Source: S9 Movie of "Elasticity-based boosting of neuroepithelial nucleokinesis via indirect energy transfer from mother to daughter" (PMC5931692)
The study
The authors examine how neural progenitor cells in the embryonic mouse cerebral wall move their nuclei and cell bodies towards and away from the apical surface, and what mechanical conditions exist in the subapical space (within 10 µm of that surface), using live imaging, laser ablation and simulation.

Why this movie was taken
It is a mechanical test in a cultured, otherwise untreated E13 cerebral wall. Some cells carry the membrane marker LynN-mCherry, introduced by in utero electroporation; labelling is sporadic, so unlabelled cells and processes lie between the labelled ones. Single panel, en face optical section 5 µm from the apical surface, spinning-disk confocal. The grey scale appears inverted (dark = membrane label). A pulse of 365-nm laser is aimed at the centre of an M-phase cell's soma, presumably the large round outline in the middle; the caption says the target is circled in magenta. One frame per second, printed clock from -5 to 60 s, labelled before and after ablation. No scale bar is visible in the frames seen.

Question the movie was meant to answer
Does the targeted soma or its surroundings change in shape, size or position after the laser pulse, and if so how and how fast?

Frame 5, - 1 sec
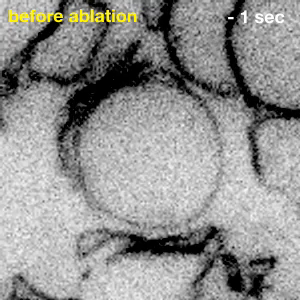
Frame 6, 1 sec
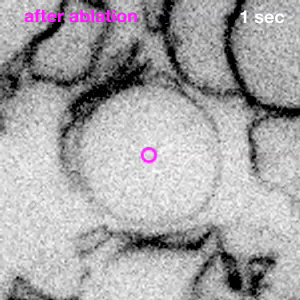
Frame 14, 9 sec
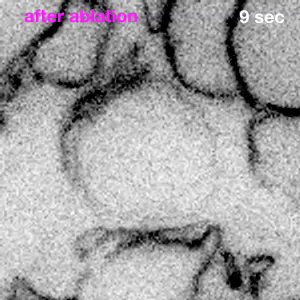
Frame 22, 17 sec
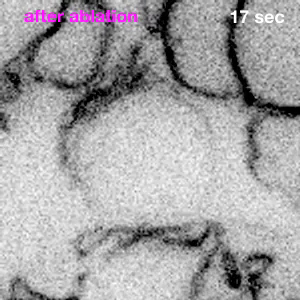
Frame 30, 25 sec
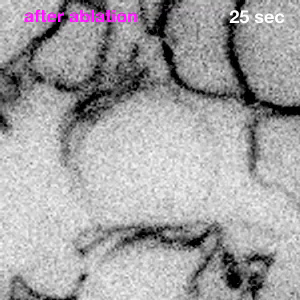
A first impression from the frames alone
Two-phase inward yielding: a step within about 3 s, then creep that is still not finished at 60 s. Seen in frames: both sides start inward in the first post-pulse frame. By the earlier measurements the span narrows about 6% within 3 s and about 28% by 60 s, and no bordering neighbour recoils outward. Inference: the fast step fits release of stored elastic compression around a load-bearing mitotic soma, and the creep fits viscous drag or continuing loss of target volume. Most of the closure belongs to the slow phase, so the initial recoil alone would miss most of the response. The clock jumps from -1 to 1 s, so the true onset of the fast step is not resolved.

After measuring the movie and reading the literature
Fast-then-slow shrinkage after zapping a dividing cell
When one dividing brain progenitor cell is hit by a laser, the tissue around it jumps inward within about three seconds and then keeps closing at a nearly steady pace for the rest of the minute, a fast-then-slow course the source paper already plots as an average.

What cannot be said comes first. No sham pulse, interphase target, inhibitor or same-cell z-stack exists for this assay among the movies listed, so the cause of either phase is untested. What follows is one cell.

A rounded mitotic progenitor near the ventricular surface holds back crowded neighbouring processes. When it is suddenly weakened by light, the neighbours move in, in two tempos. The flattened profile below is 6.25 px inward at 3 s and 21.25 px at about 59 s; the bundle opposite about 4.3 px and then 18-21 px. Against a span of about 153 px that is 7% and then 26%. Step plus line beats a single exponential in 5 of 5 tracks on these two structures; the right distal border does not show it clearly. The first reader's numbers hold.

The pulse fades the label, but imposing that fading on pre-pulse frames shifted tracks by at most a quarter pixel, and the two sides move oppositely. Focus change could not be tested. The onset is hidden by the jump from -1 to 1 s.

"Creep" is too specific. Closure is no slower in the second half-minute than in the first (span 0.50 and 0.54 px/s), and slow time constants of 200 s or less fit worse than longer ones. Steady outflow of cytoplasm from a softened cell could do this, and S26, another cell, shows signal growing beyond the apical surface, as S2B-C does. Yet the S26 soma narrows little and late. A very long tissue relaxation would also look straight.

The one comparable movie, S8, is not a repeat of the time course: it closes by about 22 s, unevenly, with brief outward shifts, and its interior gains dye signal, so leak may contribute. The paper's mean area curve is fast then slow, but its slow part does decelerate. Constant speed should not be generalised.

The source paper already holds the finding. Fig 3G is this cell; Fig 3H plots area falling to about 0.87 at 5 s and 0.69 at 60 s, still falling. The text reads it as released compression and leaves the cytoplasmic reaction open. S3F and Fig 6 concern a different ablation. The nearest other opened paper, PMC5122735, reports outward recoil of cut apical borders.

Verdict: the observation is real, elastic release is plausible and is the authors' reading, the slow phase is unexplained. Low novelty.

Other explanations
1. Viscous drag or creep of the tissue sets the slow phase (about 0.27). For: Fig 3H read by eye slows, radius rate 0.0026 to 0.0015 per s, as drag would. Against: no slowing in this cell, slow constants of 200 s or less disfavoured; a longer one is not excluded.
2. Membrane leak and cell death as main cause (about 0.13). For: S8 interior darkens with FM4-64 from about 213 to 116, partly because neighbours enter the region; GFP fades in S2D. Against: authors report no fragmentation and continuous membrane.
3. Active contraction of target or neighbours (about 0.05): untested.
4. Display, drift or focus artefact (about 0.05): contrast and drift rejected; focus not testable.

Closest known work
PMC5931692 (source, opened): same cell, same fast-then-slow fall in Fig 3H, same elastic reading. Left as new: only the explicit fit and the lack of slowing in this one cell. PMC5122735 (opened in passages): same group, laser cut of ZO-1 borders, vertices separate outward over 0.5-2 s; surface tension, not inward yielding around a soma. PMC6633395 (abstract only): recoil after ablation in mouse neural tube closure. Five ablation searches returned no separate report of inward two-phase closure around an ablated mitotic soma.

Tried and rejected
Contrast artefact: sham histogram matching moved tracks 0.25 px or less. Drift: opposite motions. Single exponential, power law and sqrt(t): worse than fast exponential + line by 75-127 AICc on the span. Half-maximum edges of faint membranes: threshold jumps with fading, not used. Curvature of the slow phase: none detected on the span. S8 late tracks: several correlations fall below 0.5 and were not used. S26 lowest level: width estimate unstable.

